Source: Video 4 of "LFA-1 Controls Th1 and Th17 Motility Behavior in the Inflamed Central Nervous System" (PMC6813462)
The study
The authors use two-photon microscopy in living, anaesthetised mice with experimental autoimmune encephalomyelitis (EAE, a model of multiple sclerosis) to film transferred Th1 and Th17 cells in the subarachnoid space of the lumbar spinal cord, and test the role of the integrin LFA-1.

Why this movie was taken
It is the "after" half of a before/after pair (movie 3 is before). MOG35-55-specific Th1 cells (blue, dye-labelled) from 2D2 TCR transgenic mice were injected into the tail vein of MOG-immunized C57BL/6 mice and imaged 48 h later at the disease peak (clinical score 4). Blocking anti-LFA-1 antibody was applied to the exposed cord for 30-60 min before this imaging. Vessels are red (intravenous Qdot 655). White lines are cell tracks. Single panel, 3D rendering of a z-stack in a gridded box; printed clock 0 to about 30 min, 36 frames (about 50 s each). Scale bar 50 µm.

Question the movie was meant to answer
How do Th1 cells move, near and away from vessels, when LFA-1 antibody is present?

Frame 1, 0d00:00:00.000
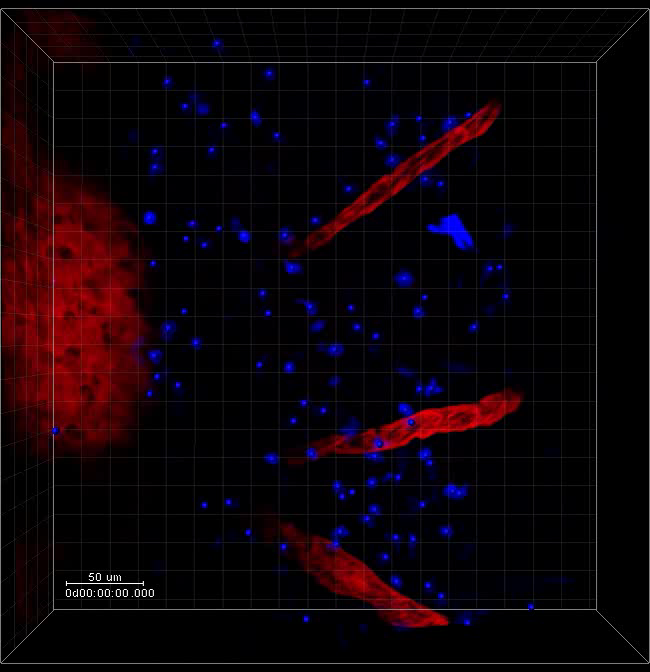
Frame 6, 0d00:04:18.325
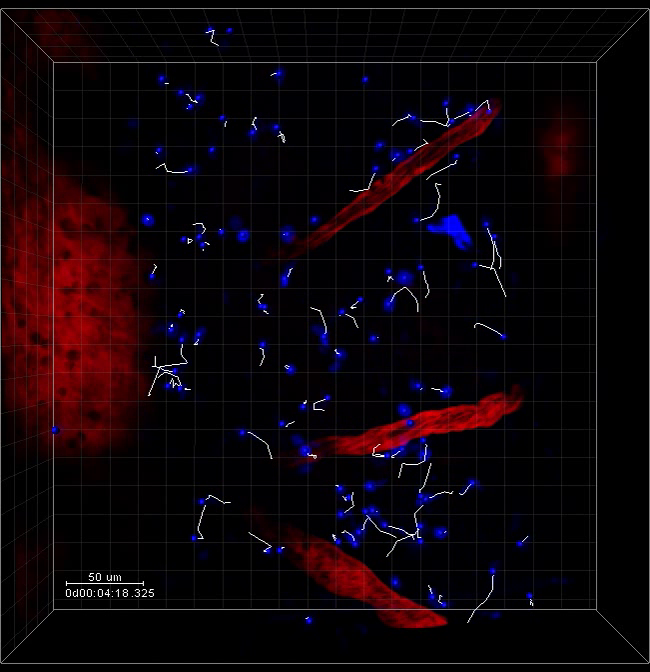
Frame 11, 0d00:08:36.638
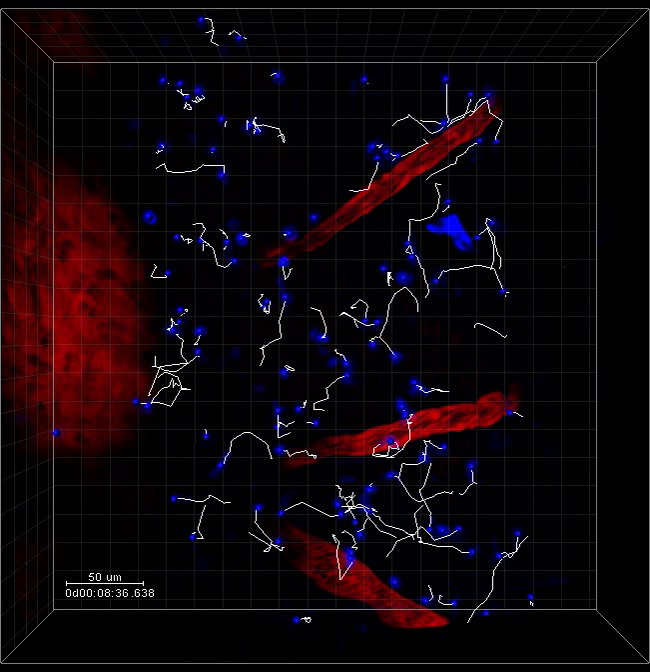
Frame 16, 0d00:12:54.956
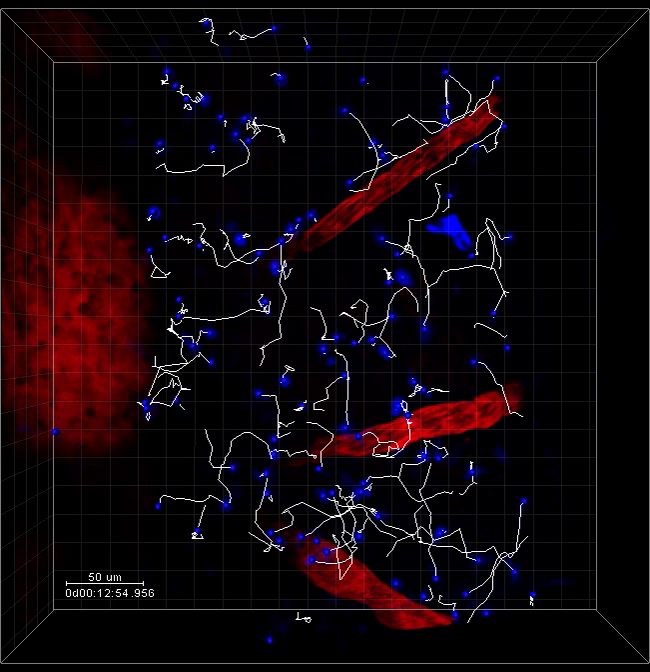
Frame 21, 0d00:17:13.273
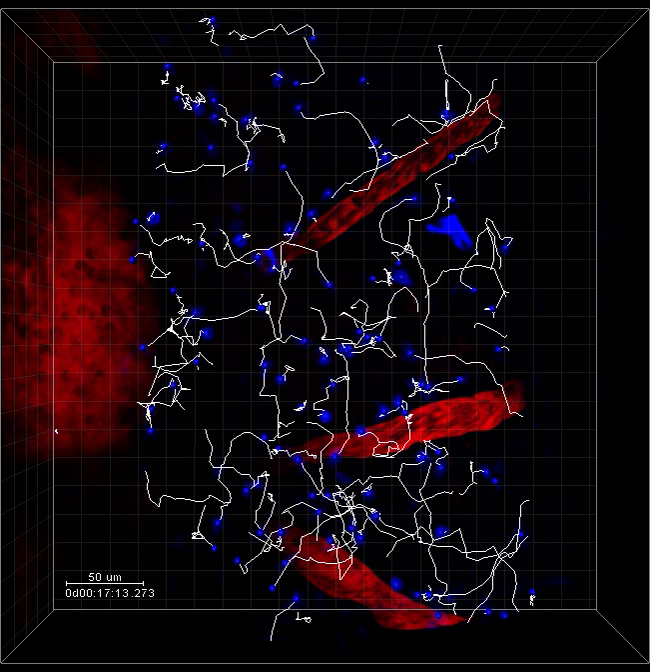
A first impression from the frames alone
LFA-1 blockade looks like a change in how many cells move, more than a cap on how fast a moving cell can go. Seen in the frames: most cells stay within about a cell length, while a minority run 30-55 µm at roughly 7-13 µm/min up to the end of the recording. From the notes: mean speed is 5.7 µm/min before and 3.7 after, barely moving cells rise from about a third to six in ten, and runs over 30 µm in four minutes fall from 16% to 5%. Inference: LFA-1 may mainly set the probability of starting or sustaining a run, while the propulsion of a running cell works without it. A mixture of fully and partly blocked cells would look similar.

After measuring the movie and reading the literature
Fewer T cells run; runners keep their speed
In one before/after pair of movies, a smaller share of tracked T cells on the mouse spinal cord was running after an antibody against LFA-1 while the runners kept nearly the same speed, but the share of runners appeared to fall before any antibody was added, so the change cannot be pinned on LFA-1 here.

What cannot be tested comes first: no isotype movie, no LFA-1-deficient Th1 cells and no measure of antibody binding are available, so the cause is open. The start-rate test was inconclusive.

T cells on the inflamed spinal cord alternate between running and jiggling in place. The source paper says LFA-1 blockade leaves Th1 cells moving, only slower and less straight. The first reader proposed that fewer cells run while runners are unaffected. I re-tracked the drawn spots, confirming long moves by fresh track lines.

In this one pair the observation holds. With 227 track fragments before and 260 after, run windows fall from 48% to 32% and slow windows rise from 28% to 47%, while run speed is 7.0 and 6.7 um/min with overlapping intervals. Shrinking every before-move by the ratio of means predicts run speed 5.7 and 35% slow windows, so uniform slowing misses both. It does reproduce the run fraction (0.38 against 0.32), and speeds at the 90th percentile are still 0.87 of before; the separation rests on run speed and slow cells. Equal straightness (0.89) is partly forced by selecting long net moves. The Th17 pair shows the same pattern, without the scaling test.

Attribution is weaker. Run fraction falls inside the recording made before antibody, 0.62, 0.48, 0.46, 0.35 by quarter, to about the after level of 0.27-0.34; the Th17 before-movie falls from 0.45 to 0.16. Against this, a stricter filter that lost most early spots shows no steady Th1 fall, and 81 long Th1 tracks slow by 0.55 um/min with an interval including zero. Runners per frame change little before antibody (24 to 20) while slow tracked cells triple, and late in the after-movie runners are not fewer (25 per frame). Which cells are present and tracked may explain part of the contrast. The isotype experiment, unchanged in mean velocity and meandering, favours LFA-1.

The paper's arrest index and stationary fraction did not change significantly, which speaks against the finding. Its cut-off is only 1.7 um per frame, so jiggling may score as moving; that is inference. By eye, Figures 6B and 6D keep a fast, straight group beside a slow crowd.

The nearest known result is the paper's own Th17 argument, that fewer cells move rather than movers changing. What is left as new is that pattern in one Th1 pair and the fall before antibody. Limits: one field, 2D projection, tracked cells only, fragmented tracks.

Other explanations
1. Changing set of tracked cells: slow cells enter or are picked up by manual tracking. For: slow cells per frame 5.4 to 17.3 in movie 3 while runners go 23.8 to 19.5; spots per frame 55 to 97; within-cell change in 81 long tracks only -0.55 um/min, CI -1.21 to 0.08. Against: Th17 movie 5 slows within cells (74 tracks, -0.60, CI -1.08 to -0.08) and loses runners (13.8 to 6.3 per frame). Some false spots on large bright cells may add to the slow class. About 27%.
2. Time or preparation effect independent of LFA-1 (exposure, anaesthesia, imaging, antigen contact). For: falls inside both pre-antibody movies. Against: unchanged isotype means; movie 4 does not keep falling; the strict filter shows no steady fall in movie 3. About 25%.
3. Uniform slowing, the paper's wording for Th1. Misses run speed and slow fraction. For it: it reproduces the run fraction, and upper speed ratios stay below 1 (0.87 at the 90th percentile). About 8%.
4. Mixture of fully and partly blocked cells or uneven antibody access, a form of the LFA-1 explanation. In the after-movie the upper left is nearly static (0.01 of 178 windows) and the lower left is not (0.45 of 67), but the upper left was already slowest before (0.09 of 43). Not excluded.
5. Drift or fading: drift too small; fading affects only the end of movie 3, and the fall is present by frame 26. Unlikely.

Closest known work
Nearest, opened: PMC6813462 (the source). Same data; makes the fraction-not-speed argument for Th17, denies it for Th1. Left as new: the same pattern in one Th1 pair, the scaling test, and the fall before antibody.

PMC10151683 (passages opened): same group and protocol with alpha4 integrins; mean velocity, arrest and displacement, Th1 unchanged and Th17 slowed; no run-speed split in passages read.

PMC4865483 (passages opened): review; LFA-1 contributes about 10-40% of lymph-node T-cell speed, none in activated T cells in slices; proposes anchorage-dependent and -independent modes. Other tissue, mean velocities.

PMC5943560 (passages opened): LFA-1 review; blockade abolished directed high-velocity migration of naive T cells, contrary in emphasis.

PMC5647329 (passages opened): intermittent run/confined migration of lung T cells under drugs; same kind of analysis, other molecules.

PMC7694901 (passages opened): Th1/Th17 motility in EAE, no LFA-1 motility block in passages read.

Woolf 2007 and Katakai 2013, cited by the reviews, were not opened.

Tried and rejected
Uniform slowing: misses run speed and slow fraction, but reproduces run fraction. Drift: too small. The first spot filter left false spots on large bright cells. A stricter filter lost most early spots (18 and 13 per frame) because persistent track lines entered its background; its result, with no steady fall before antibody and an after-movie rising from 0.17 to 0.32-0.38, goes against my time course and is reported for that reason. A corrected filter kept 55-106 spots per frame in the Th1 movies; it was not run on movie 6. One script returned nothing. Figure 6 could not be digitised. Start/stop rates are too uncertain to use. Uneven antibody access: regional difference already present before antibody.

